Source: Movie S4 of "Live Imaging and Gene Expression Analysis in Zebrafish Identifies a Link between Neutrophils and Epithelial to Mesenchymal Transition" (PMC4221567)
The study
The authors express oncogenic human Ras (HRasV12, constitutively active) in scattered cells of the epidermis of zebrafish larvae, then use live imaging and gene expression analysis to study the transformed cells and the innate immune cells around them.

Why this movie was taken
It is part of the basic description of how host leukocytes respond to the Ras-expressing cells; a companion movie shows wild-type HRas as the control, and others show macrophages. The trunk of a live, anaesthetised mpx:GFP larva is filmed at 3.5 days post fertilization. Magenta is RFP-HRasV12, driven by the epidermal krt4 promoter in a mosaic of cells and reported to sit at the membrane; green is GFP in neutrophils. Spinning disk confocal; 15 frames, 2 min apart, clock 0 to 28 minutes. The large panel is the main view; the narrow strips at the top and right appear to be side views of the same volume (not explained in the paper). No scale bar is visible.

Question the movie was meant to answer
How do neutrophils behave, and where are they, relative to epidermal cells expressing HRasV12?

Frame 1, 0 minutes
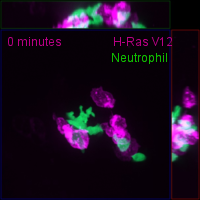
The larval epidermis at this age is a thin, two-layered sheet; krt4 reporters label both its outer periderm and its inner basal layer at 2–3 days (PMC6778804), so the promoter alone does not say which layer each labelled cell occupies. HRasV12 cannot efficiently hydrolyse GTP, so it keeps growth and survival signalling on in scattered cells while their unlabelled neighbours stay normal. Neutrophils normally circulate or crawl through tissue, entering skin when wounding or infection releases attractants; in earlier zebrafish work, hydrogen peroxide helped draw leukocytes to Ras-transformed skin cells (PMC3001901). The movie tests whether neutrophils merely pass these cells or stay and interact with them.

Recruitment has already happened when filming starts, since the GFP-positive neutrophils in view lie at or near the HRasV12 cells. One, or several pressed together, sends branched, blunt protrusions away from the left-hand cell group while its body abuts that group, a shape typical of active crawling. A neighbouring extension reaches toward the second group, where another neutrophil overlaps the Ras cells; a compact, oval one sits at that group's edge. The upper HRasV12 cell has no neutrophil touching it, so association is uneven. Many Ras cells look rounded and clumped rather than flat, possibly an effect of the oncogene. Where RFP and GFP overlap, the neutrophil could lie above, below or inside the Ras cell; projection through depth cannot separate these.

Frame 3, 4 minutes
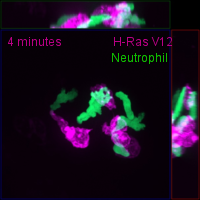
The neutrophils are patrolling from one HRasV12 cell to another, exchanging contacts within minutes. The branched neutrophil leaves the left-hand group, reaches the edge of the previously uncontacted upper Ras cell by 2 minutes, and by 4 minutes has spread a broad, perforated front across it with its narrow rear trailing. This fits the usual neutrophil pattern of actin-driven protrusion in front and myosin-driven contraction behind; the directed approach suggests a local attractant, but chance contact during crawling is possible.

Around the second group, neutrophils elongate and bend along the Ras cells, and one probably crosses the group's lower end. The left-hand group loses its overlapping neutrophil signal, yet a dimmer neutrophil still meets its tapered tip. That Ras extension has lengthened, perhaps pulled by adhesion to the departing neutrophil or pushed out by the Ras cell itself. No Ras cell is visibly engulfed or destroyed.

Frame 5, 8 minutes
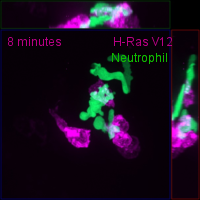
The neutrophils now split into two behaviours: one stays on its target while the others keep moving. The neutrophil on the upper HRasV12 cell has held its overlap since 4 minutes, its lacy front constantly remodelling while its rear rounds into a knob. In the side view it forms a thin, slanting band beside the Ras cell, suggesting it is spread along one face of that cell, not inside it.

The dim neutrophil leaves the left-hand group, lies beyond the upper Ras cell by 6 minutes, and by 8 minutes has probably rounded that cell's far edge toward the second group. A brighter, long, bent neutrophil, probably one that shifted off the second group's outer side, passes the same edge in the opposite direction. Two cells moving opposite ways past one Ras cell argue against a single sweep of attractant carrying all of them along. At the second group's inner side, a rounded neutrophil body joins a narrow neck overlapping the Ras cells, probably squeezing between cells or gripping a target.

The left-hand Ras extension persists, with fine branches at its tip but no neutrophil there, so continued pulling is not needed to maintain it.

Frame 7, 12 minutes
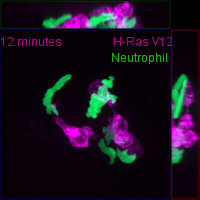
The neutrophils keep redistributing among the HRasV12 cells, and a roaming one revisits a target that others had left. The long neutrophil passing the upper Ras cell straightens by 10 minutes, then probably turns toward the left-hand group; by 12 minutes its forked front grips the tip of that group's extension. Such a direct turn suggests local guidance, though chance contact remains possible. Meanwhile, the neutrophil on the upper Ras cell holds on, drawing in its rear knob while lobes push past the target's edges, so it is anchored but still motile.

The dim neutrophil probably comes down the second group's outer side by 10 minutes and lies against its inner side by 12, circling the Ras cells rather than stopping. Other neutrophils shift toward that group's lower end, where one cups the outermost Ras cell with a jagged front. This could be probing or an attempt to engulf, but no uptake is visible.

The Ras cells change shape too. The upper cell tapers toward the second group, and a membrane thread joining the two, barely detectable since filming began, becomes clearer. The left-hand group sprouts lobes, with a small RFP-positive piece nearby. Neutrophil traction or the Ras cells' own protrusive activity could produce these.

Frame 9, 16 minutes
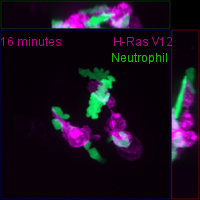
The neutrophils keep trading targets, so several HRasV12 cells are now contacted from more than one side. The neutrophil gripping the left-hand extension straddles the stalk by 14 minutes, then draws in its long rear and sits astride it as two compact lobes at 16. Another neutrophil leaves the second group and presses a narrow neck against the opposite side of the same Ras cell, which rounds up as its spiky protrusions give way to a knob.

The neutrophil that cupped the outermost Ras cell lets go and leaves it intact, which argues for probing rather than engulfment. It elongates onto the next cell, then rounds within that cell's outline; close wrapping, squeezing beneath it or entry are all possible.

The upper Ras cell stretches toward the second group, about 30% longer than at the start. At 14 minutes it shows two lobes with a waist, which even out by 16, while its thread to the second group thickens into a bridge. Transient squeezing, pull through the bridge or two overlapping cells could explain the waist. The anchored neutrophil barely moves but still ruffles over it. The dim neutrophil, probably the one from the second group's inner side, passes the upper cell again, and the side view puts it on the opposite face.

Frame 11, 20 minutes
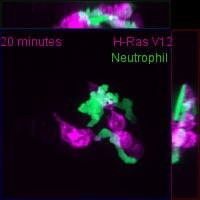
The neutrophils are relaying through the gap between the HRasV12 groups, and the cells they leave remain intact. The neutrophil straddling the left-hand extension streams along that Ras cell by 18 minutes, then leaves it. It probably joins the anchored neutrophil, whose patch has gained lobes and a dimmer trailing arm; the side view shows extra GFP signal beside the thin band.

The neutrophil rounded within the second group's cell slides out into the gap by 18 minutes, leaving a smooth, round Ras cell. This favours wrapping or squeezing beneath over lasting entry. By 20 minutes, one or two neutrophils bridge the left-hand cell's knob and the second group, with a long body hugging the outermost cell.

Freed of most contacts, the left-hand Ras cell goes from round to angular, so its rounding was reversible, not a sign of death. Released neutrophil pressure or its own cortical activity could explain this. The dim neutrophil beyond the upper cell probably swings round to its other side, still circling nearby.

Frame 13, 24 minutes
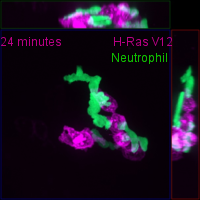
One neutrophil peels away from the upper HRasV12 cell while another keeps overlapping it, so lingering at one target does not bind every neutrophil equally. One pushes past the cell's far edge by 22 minutes, and by 24 minutes it has become a long, bent body with a forked front outside the cluster. The other slides toward the second group and touches its nearest Ras cell, while its slanting band shifts the same way in the side view. Its retreat uncovers more of the upper Ras cell, whose membrane outline is continuous.

At the second group, a neutrophil wraps around the outermost Ras cell in a U by 22 minutes, then gathers along its outer side, still overlapping it at 24. Opening the cup without visible uptake again favours probing, though a small overlap inside a neighbouring cell remains unresolved.

The left-hand Ras cell's long extension thins and then retracts within about two minutes, with no neutrophil touching it, so the Ras cell can probably withdraw it by its own contractility. On its opposite side, the knob has drawn out into a tapered process, and the dim neutrophil, probably come across from the second group, now overlaps it, keeping the exchange going.

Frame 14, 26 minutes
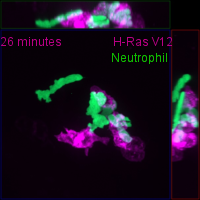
One neutrophil now loses contact with the HRasV12 cells, while the others stay engaged. The long, bent neutrophil pulls its rear off the upper Ras cell and straightens, with a ragged front leading and a smooth rear trailing, as in rapid polarized crawling. The side views show it slanting through depth, so it is probably changing tissue level as well as direction. Any attractant therefore does not hold every neutrophil.

The slanting-band neutrophil still overlaps the upper Ras cell, and now also sends a narrow foot to the left-hand Ras cell. The dim neutrophil probably slips from beside that cell into the gap below the upper one. The neutrophils on the outermost Ras cell have moved off, probably inward along the second group, leaving that cell intact.

The left-hand Ras cell sharpens into spikes, and its existing tapered process lengthens by roughly a fifth once the dim neutrophil has left it. Neutrophil traction could have helped draw out that process, but it was there before the dim neutrophil came, and the spikes on uncontacted sides favour the Ras cell's own protrusive activity.

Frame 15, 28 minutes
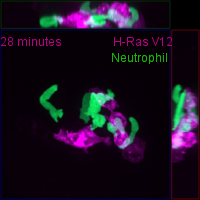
The neutrophil that had moved clear of the cluster turns back toward it. Its forked front now points toward the left-hand Ras cell, close to it but not touching, while its rear still follows the outward path, bending the body into a V. The side view no longer shows it slanting through depth; it lies near that Ras cell's level. Renewed attraction could steer this turn, but ordinary wandering could too.

The slanting-band neutrophil keeps its overlap with the upper Ras cell and its foot on the left-hand one. The dim neutrophil appears beside it, separated in depth, probably having passed behind or in front from the gap. It seems to have circled the Ras cells about twice during filming, which fits repeated patrol of the same targets. Along the second group, a neutrophil curls around the outer side, while another overlaps a Ras cell whose membrane ring is intact.

The left-hand Ras cell keeps both its tapered process and its spikes. Over 28 minutes, neutrophils linger, leave and return, with no clear engulfment of a whole Ras cell.

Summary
Constitutively active HRasV12 keeps signalling in scattered, krt4-expressing epidermal cells. Neutrophils crawl among these cells, probably by actin-driven protrusion at the front and contraction at the rear. They are already beside the Ras cells at 0 minutes. One branched neutrophil reaches the previously untouched upper Ras cell by 2 minutes and spreads over it by 4. Contact then takes two forms. A neutrophil patch at that cell persists to 28 minutes, though individual neutrophils probably joined and left it around 18–24. Others travel between targets: one reaches the stalked Ras cell's tip by 12 minutes, straddles the stalk by 14, and leaves soon after 18. A dimmer neutrophil probably circles the Ras cells about twice, roughly 10 minutes per circuit. Neutrophils cup the outermost cell of the Ras row at 12 and 22 minutes, and leave it intact both times. One neutrophil moves outward by 26 minutes, then turns back by 28. The Ras cells remodel too: the upper cell stretches while a faint thread to the row thickens into a bridge by 14–16 minutes, and the stalked cell rounds up by 16, becomes angular, loses its extension by 24, and grows spikes by 26. No attractant was imaged, so guidance remains an inference.

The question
Neutrophils gather around HRasV12 cells and move among them, mixing lingering association with brief contacts, wrapping and return visits. The movie answers this partly. Close association is clear throughout; 4–16 minutes shows both lingering and exchange, and 26–28 shows departure and turning back. Most visible neutrophils stay at or near the cluster. The side views separate some neutrophils from Ras cells in depth, so overlap in the main view does not always prove contact. Whole-cell engulfment is not seen, but small uptake or entry between cells cannot be excluded; earlier zebrafish work did report neutrophils engulfing pieces of Ras-transformed cells (PMC3001901). Initial recruitment precedes filming. In the companion wild-type HRas movie, a single neutrophil is in view beside a flat sheet of Ras cells; it overlaps the edge, backs off, then returns and crosses the cells. Touching and returning are therefore not special to the oncogene; what differs is the crowd and its sustained engagement. One movie of each cannot establish that difference.

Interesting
1. The stalked Ras cell remodels within minutes, including on sides without neutrophils (16–28 minutes). This could reflect Ras-driven protrusion and contractility. I am moderately confident that it is partly cell-autonomous: in the companion movies, HRasV12 cells extend and retract processes over hours while wild-type HRas cells stay flat and nearly still, though leukocytes were not labelled there. Deplete neutrophils, and separately inhibit Rho kinase.

2. The neutrophil at the upper Ras cell forms a thin, straight, slanting sheet in the side view (4–28 minutes), with a gap from that cell in places. It may be crawling along a tissue boundary rather than gripping its target. The shape is clear; the substrate is a guess. Label basement membrane and both epidermal layers, then image at higher depth resolution.

3. Very faint RFP-positive outlines away from the cluster attract no visible neutrophils in any frame shown. A Ras dose threshold could explain this, but so could depth or neutrophils already being occupied; the dim outermost cell is visited. Confidence is low. Measure neutrophil dwell time against HRasV12 level across many larvae using inducible expression.

